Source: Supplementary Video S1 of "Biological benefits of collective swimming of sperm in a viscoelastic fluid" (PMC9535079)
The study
The authors put thawed bull (Bos taurus) sperm into a microfluidic channel filled with 0.7% long-chain polyacrylamide in TALP medium, which imitates the viscoelasticity of cervical mucus, and compare individually swimming sperm with sperm in clusters, without flow and under controlled flow rates.

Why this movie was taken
It is one of three example clips of sperm behaviour under the strongest flow, 5 µl/min (13.5 1/s shear rate; the supplement prints "5 µm/min"). Single-panel phase contrast, 20x objective, no fluorescent marker, focused on the lower channel surface, at 38.5 °C. Recorded at 6.67 frames per second (about 0.15 s apart) and remade for playback at 7. In the paper's convention flow runs left to right, but no flow arrow is visible in the frames checked. No clock or scale bar is visible either.

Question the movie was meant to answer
Under a strong flow, what happens over time to a sperm's position and to the direction its head points?

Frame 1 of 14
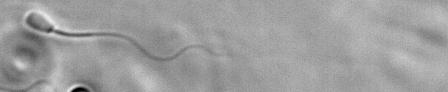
The main cell is a bull sperm near the lower channel wall, built as a flat, paddle-shaped head carrying condensed DNA and the acrosome, a neck, a mitochondria-wrapped midpiece and a long flagellum. Dynein motors slide the axoneme's microtubules past one another, and their regulated activity turns that sliding into bends that travel toward the tip and push the cell head-first. Polyacrylamide makes the medium store elastic stress as cervical mucus does; in other work, such fluids largely suppress cell rolling (PMC5466690, PMC8387022).

Near a wall, shear can turn sperm to face upstream (rheotaxis), because the head lies in slower fluid by the surface while the tail samples faster fluid and is swept downstream (PMC4031982). The test is whether propulsion and this alignment hold up at 13.5 1/s, or whether drag carries the cell away or turns it.

At this moment the head points upstream, about 20 to 25 degrees off the flow line, if flow follows the paper's left-to-right convention, and the tail trails downstream. The midpiece is nearly straight while the bends lie farther along the flagellum, a shape consistent with active beating, though one still cannot prove it. The tail fades toward its tip, where a bull flagellum tapers to about 0.2 µm (PMC5466690); it may also leave the focal plane. Part of another flagellum lies nearby, so this sperm is not entirely alone.

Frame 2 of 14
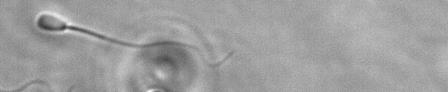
The sperm is losing ground to the flow: its head has moved about half a head length tail-first in 0.15 s while still facing upstream. Two things point to drag rather than a shift of the view: out-of-focus particles have apparently swept much farther in the same direction, supporting the assumed flow direction, and the neighbouring flagellum has barely moved. That the sperm lags far behind the particles fits slower fluid near the wall, probably helped by its upstream thrust.

The flagellum has changed shape: its front part is now straight and slanted, and the bends farther back have been rearranged, with a sharp curve near the tip. This strengthens the case for active beating, although several beat phases could be missed between frames and passive bending is not fully excluded.

The head's long axis has also swung closer to the flow line. This could be shear alignment, or just the side-to-side yaw of each beat; one interval cannot separate them.

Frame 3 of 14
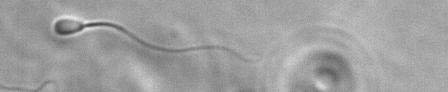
The flow keeps carrying the sperm backward, yet it still faces upstream. Its head slips about 0.6 head length downstream, somewhat more than the 0.4 of the previous step, so drag still exceeds thrust. The large out-of-focus particle, if it is the same one, travelled about ten times farther, as expected if it rides in faster fluid well above the wall. Its step also lengthened a little, so a slightly faster flow or longer interval may share in the larger slip.

The head's long axis has now swung through the flow line and tilts slightly the other way. That weakens the idea of steady shear alignment and favours beat-driven yaw around an upstream heading.

The flagellum has gone from a straight, slanted front part to a smooth S-shaped wave, with a new bend near the midpiece and the sharp curve at the tip gone. Bending in this stiff front region points to dynein-driven beating rather than a tail merely trailing in the flow. The neighbouring flagellum has also changed shape, so that cell is probably beating too.

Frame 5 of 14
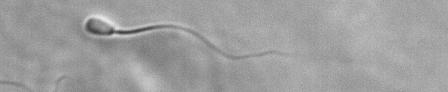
The sperm keeps facing upstream while being carried backward: its head slips roughly 0.55 head length in each 0.15 s interval, a little over one head length in total. This steady rate suggests a stable balance in which drag exceeds the cell's average thrust. Taking a bull sperm head as about 9 µm long, the slip is roughly 30 µm/s, believable for a cell within a few micrometres of the wall at this shear rate.

The head's long axis has swung back across the flow line by just over 20 degrees in the first interval, then eased back by less than 10. This back-and-forth supports yaw driven by the beat around an upstream heading. The front of the flagellum, including the midpiece, reversed its curvature with that first swing, as alternating dynein activity on the axoneme's two sides would do.

The flagellum then looks much alike in the last two frames, with its front bends sitting slightly nearer the neck. The camera probably caught nearly the same beat phase twice, after slightly less than a whole number of beats, so this similarity does not show that beating slowed or that waves ran backward.

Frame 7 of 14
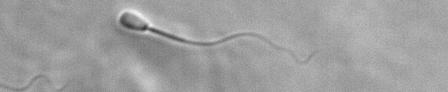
The sperm is still losing ground tail-first, slipping about 0.6 head length in each 0.15 s step, while a blurred background patch stays put, so the cell itself is moving. Its head remains upstream-facing, tilted to the same side by roughly 15 to 25 degrees: shear is not turning it around, but its thrust does not match the drag.

The flagellum is beating throughout. The midpiece first reversed its curvature, with a trough replacing a crest, as the head shifted about a quarter head length sideways. The bends then sat slightly farther from the neck, consistent with dynein-driven waves moving tipward, although whole beats may be missed between frames. These unequal phase steps came with similar slips, so drift depends little on the beat phase sampled; they cannot give a beat frequency.

The neighbouring flagellum also changed shape and its bends shifted upstream, so it is not being swept along like this sperm. Its head is unseen, so swimming and wave travel cannot be separated.

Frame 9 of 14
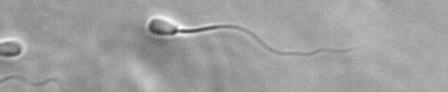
The sperm still faces upstream while drag carries it backward, slipping about 0.6 and then 0.5 head length. The small difference could come from the beat phase sampled, so it does not show stronger thrust. The head swings almost into line with the flow, then tilts back by roughly 10 degrees, again fitting beat-driven yaw around a maintained heading.

The flagellum carries clearer evidence of a tipward wave: a bend beside the neck and the opposite bend behind it both end up about 1.3 head lengths farther along the tail, as expected from dynein-driven propagation, although skipped beats remain possible.

A second sperm enters from upstream with a rounded, tailless end leading, so it probably points downstream with its tail still out of view. It advances at least 0.7 head length in one interval, perhaps because thrust adds to flow. Upstream orientation therefore may not be universal here. The neighbouring flagellum keeps changing shape without being swept downstream, so cells differ in how they withstand this flow.

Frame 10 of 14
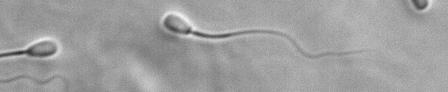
The second sperm now shows its flagellum trailing upstream, confirming that it faces downstream; shear has not turned every cell in view upstream. It advances about 1.25 head lengths in 0.15 s, while the upstream-facing sperm slips about 0.5. Flow probably adds to thrust in one cell and opposes it in the other. If both sat at the same height and swam equally fast, the local flow would be near 55 µm/s and their swimming speed near 20 µm/s, but height differences alone could also separate them.

The main sperm's head tilts about 12 degrees further to the same side, to just over 20 degrees, still within its earlier yaw range. Along its flagellum, a fresh bend occupies the midpiece while the older bends sit up to about 0.6 head length farther from the neck, again fitting dynein-driven waves travelling tipward.

A third rounded end, probably a sperm head, comes in from the side of the view near its downstream end. Since the rounded end leads, this cell probably points across the flow, but its tail is still unseen. The neighbouring flagellum still changes shape with little net drift.

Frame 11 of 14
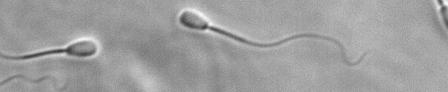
The upstream-facing sperm is still beating and still losing to the flow, slipping tail-first about another 0.55 head length in 0.15 s. Its head keeps nearly the same 20 degree tilt and shifts about 0.15 head length toward the side it points to, as partial thrust along that heading could produce, although beat-driven sway would also fit.

The flagellum's three main bends all end up about one head length farther from the neck, leaving the midpiece almost straight and the tip hooked. This coordinated shift again fits dynein-driven waves travelling tipward rather than passive trailing, with skipped beats still possible.

The downstream-facing sperm advances about 1.4 head lengths without turning, closing on the first, again as if flow adds to its thrust. The third cell now shows its neck behind a head lying largely across the flow, and it has moved roughly 0.8 head length across the stream, head-first, while being carried a similar distance downstream. Flow along the channel cannot easily supply that sideways movement, so this cell is probably swimming across the stream. The neighbouring flagellum still shows little net drift.

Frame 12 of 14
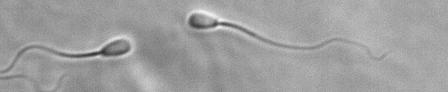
The upstream-facing sperm loses less ground this time, slipping tail-first only about 0.3 head length in 0.15 s. The downstream-facing cell also slows, advancing about 1.2 head lengths. Both lose a similar 0.2 to 0.25 head length of travel, and their speed difference stays near 0.9. That fits a brief dip in the flow they share better than a shorter frame interval, which would have cut the faster cell most; changes in thrust within each beat remain possible. The gap between their heads narrows from about 3 to 2 head lengths.

The upstream-facing head swings back almost into line with the flow, again consistent with beat-driven yaw. A new bend forms at its midpiece, while older bends end up roughly 0.6 to 1.1 head lengths farther from the neck, continuing the pattern expected of tipward dynein-driven waves.

The downstream-facing cell now shows alternating bends along its flagellum, with a bend closer behind the neck than before, and its head tilts by about 12 degrees without turning: it is probably beating too. The third cell is gone from the downstream edge, probably carried out of view.

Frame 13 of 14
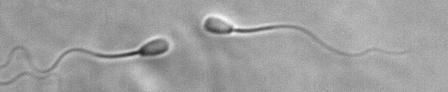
The upstream-facing sperm is again carried backward at its usual rate, about 0.55 head length in 0.15 s, so the smaller slip just before was not a lasting gain in thrust. The downstream-facing cell also moves slightly faster, about 1.3 head lengths, which fits a shared cause such as local flow. Their heads are now only about 1.2 head lengths apart, but neither has turned away.

The upstream-facing head tilts back to roughly 10 degrees. Its bends sit about 0.7 to 1.5 head lengths farther from the neck, as expected of continuing tipward dynein-driven waves.

By contrast, the downstream-facing cell keeps almost the same flagellar shape and head tilt while advancing. Because its front bend and head tilt changed in the interval before, the camera has more likely caught the same beat phase than a rigid tail, though weak beating while riding the flow is not excluded. Its tail now overlaps the neighbouring flagellum, so their ends cannot be assigned confidently.

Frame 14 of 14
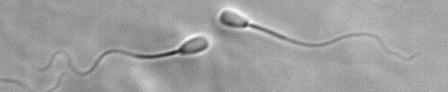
The upstream-facing sperm ends the clip as it began, holding its heading while drag carries it tail-first, here about another 0.5 head length. Its head tilt barely changes, but it sways about 0.2 head length sideways as the front of the flagellum reverses curvature, with a trough where a crest had been. That is consistent with alternating dynein activity; this half-wave change leaves the wave's direction ambiguous.

The downstream-facing sperm advances about 1.4 head lengths with the same head tilt and nearly unchanged bends for a second interval. Its tail flexed earlier, so its beat rate probably falls near a multiple of the camera rate, though a weakly beating tail riding the flow remains possible. Its tail end is now distinct from the neighbouring flagellum, resolving the earlier overlap.

The heads nearly meet but remain offset sideways, without visible contact or turning. Over roughly two seconds, this strong flow reset position but not heading: the tracked sperm was swept downstream facing upstream, while another faced downstream.

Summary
Each sperm is a dynein-driven swimmer near a wall, where its thrust competes with drag from the sheared, mucus-like fluid. The tracked cell faced upstream (assuming left-to-right flow, which the drifting particles support) and kept beating. New bends formed near the midpiece, and the pattern usually shifted toward the tip, while the head yawed between about 4 degrees to one side of the flow line and 24 to the other, averaging some 12 to 13 degrees off it. Drag still exceeded thrust: from 0 to 1.95 s the cell slipped tail-first about 7 head lengths, usually 0.5–0.6 per 0.15 s. That is about 30 µm/s if a head is 9 µm long.

A second sperm entered at about 1.2 s facing downstream and travelled head-first at about 1.2–1.4 head lengths per interval, without turning. Its flow and thrust probably added, though greater height could also explain its speed. A third sperm came in from the side, pointing largely across the flow; it moved about 0.8 head length across the stream in one interval while drifting downstream, then left view. By 1.95 s the first two heads nearly met, offset sideways and without visible contact. A neighbouring flagellum changed shape throughout but drifted little.

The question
Position changes steadily downstream, while heading is largely kept. Frames 1, 5, 9, 12 and 14 show the tracked sperm carried tail-first with its head still upstream, never more than about 25 degrees off the flow line. Frames 9–14 show another sperm carried head-first, facing downstream, and frames 10–11 a third facing across. Strong flow therefore moved all three downstream without imposing one heading.

The movie answers this for these cells over about two seconds, but only partly in general. In the companion clips at the same flow, one sperm travels head-first downstream much like the second cell here, one turns from upstream-facing to partly downstream-facing over several seconds, and another makes headway upstream. Neither the kept heading nor the backward slip is thus universal. No weaker-flow clip is available, and the tracked cell already faced upstream at the start, so the movie cannot show whether shear turned it that way. In other work, strong shear carries even aligned sperm downstream, upstream alignment of bull sperm is less efficient in viscous fluid (PMC4031982), and non-rolling sperm respond less to flow (PMC8387022); this could help explain the mixed headings.

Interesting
First, the tracked head shows its broad face in every frame, with no edge-on view. Rolling may be suppressed by the elastic fluid or nearby wall; elsewhere at least 75% of bull sperm in polyacrylamide swam without rolling (PMC5466690). I am moderately confident, because rolls could fall between frames. High-speed imaging in polymer and in Newtonian fluid of matched viscosity would test this.

Second, the downstream-facing sperm keeps nearly the same front flagellar shape in frames 12–14, while moving over a head length per interval. Its front bend and head tilt changed between frames 11 and 12, so a beat near a multiple of the camera rate seems likelier than a rigid tail. Recording above 100 frames per second, alongside immotile sperm, would settle it.

Third, the neighbouring flagellum keeps changing shape yet resists the drift. Its unseen head may be stuck to the wall, or the cell may be swimming upstream as fast as it is carried back. I cannot choose: a companion clip shows that some sperm do hold their own against this flow. A wider view, with flow stopped or reversed, would distinguish them.

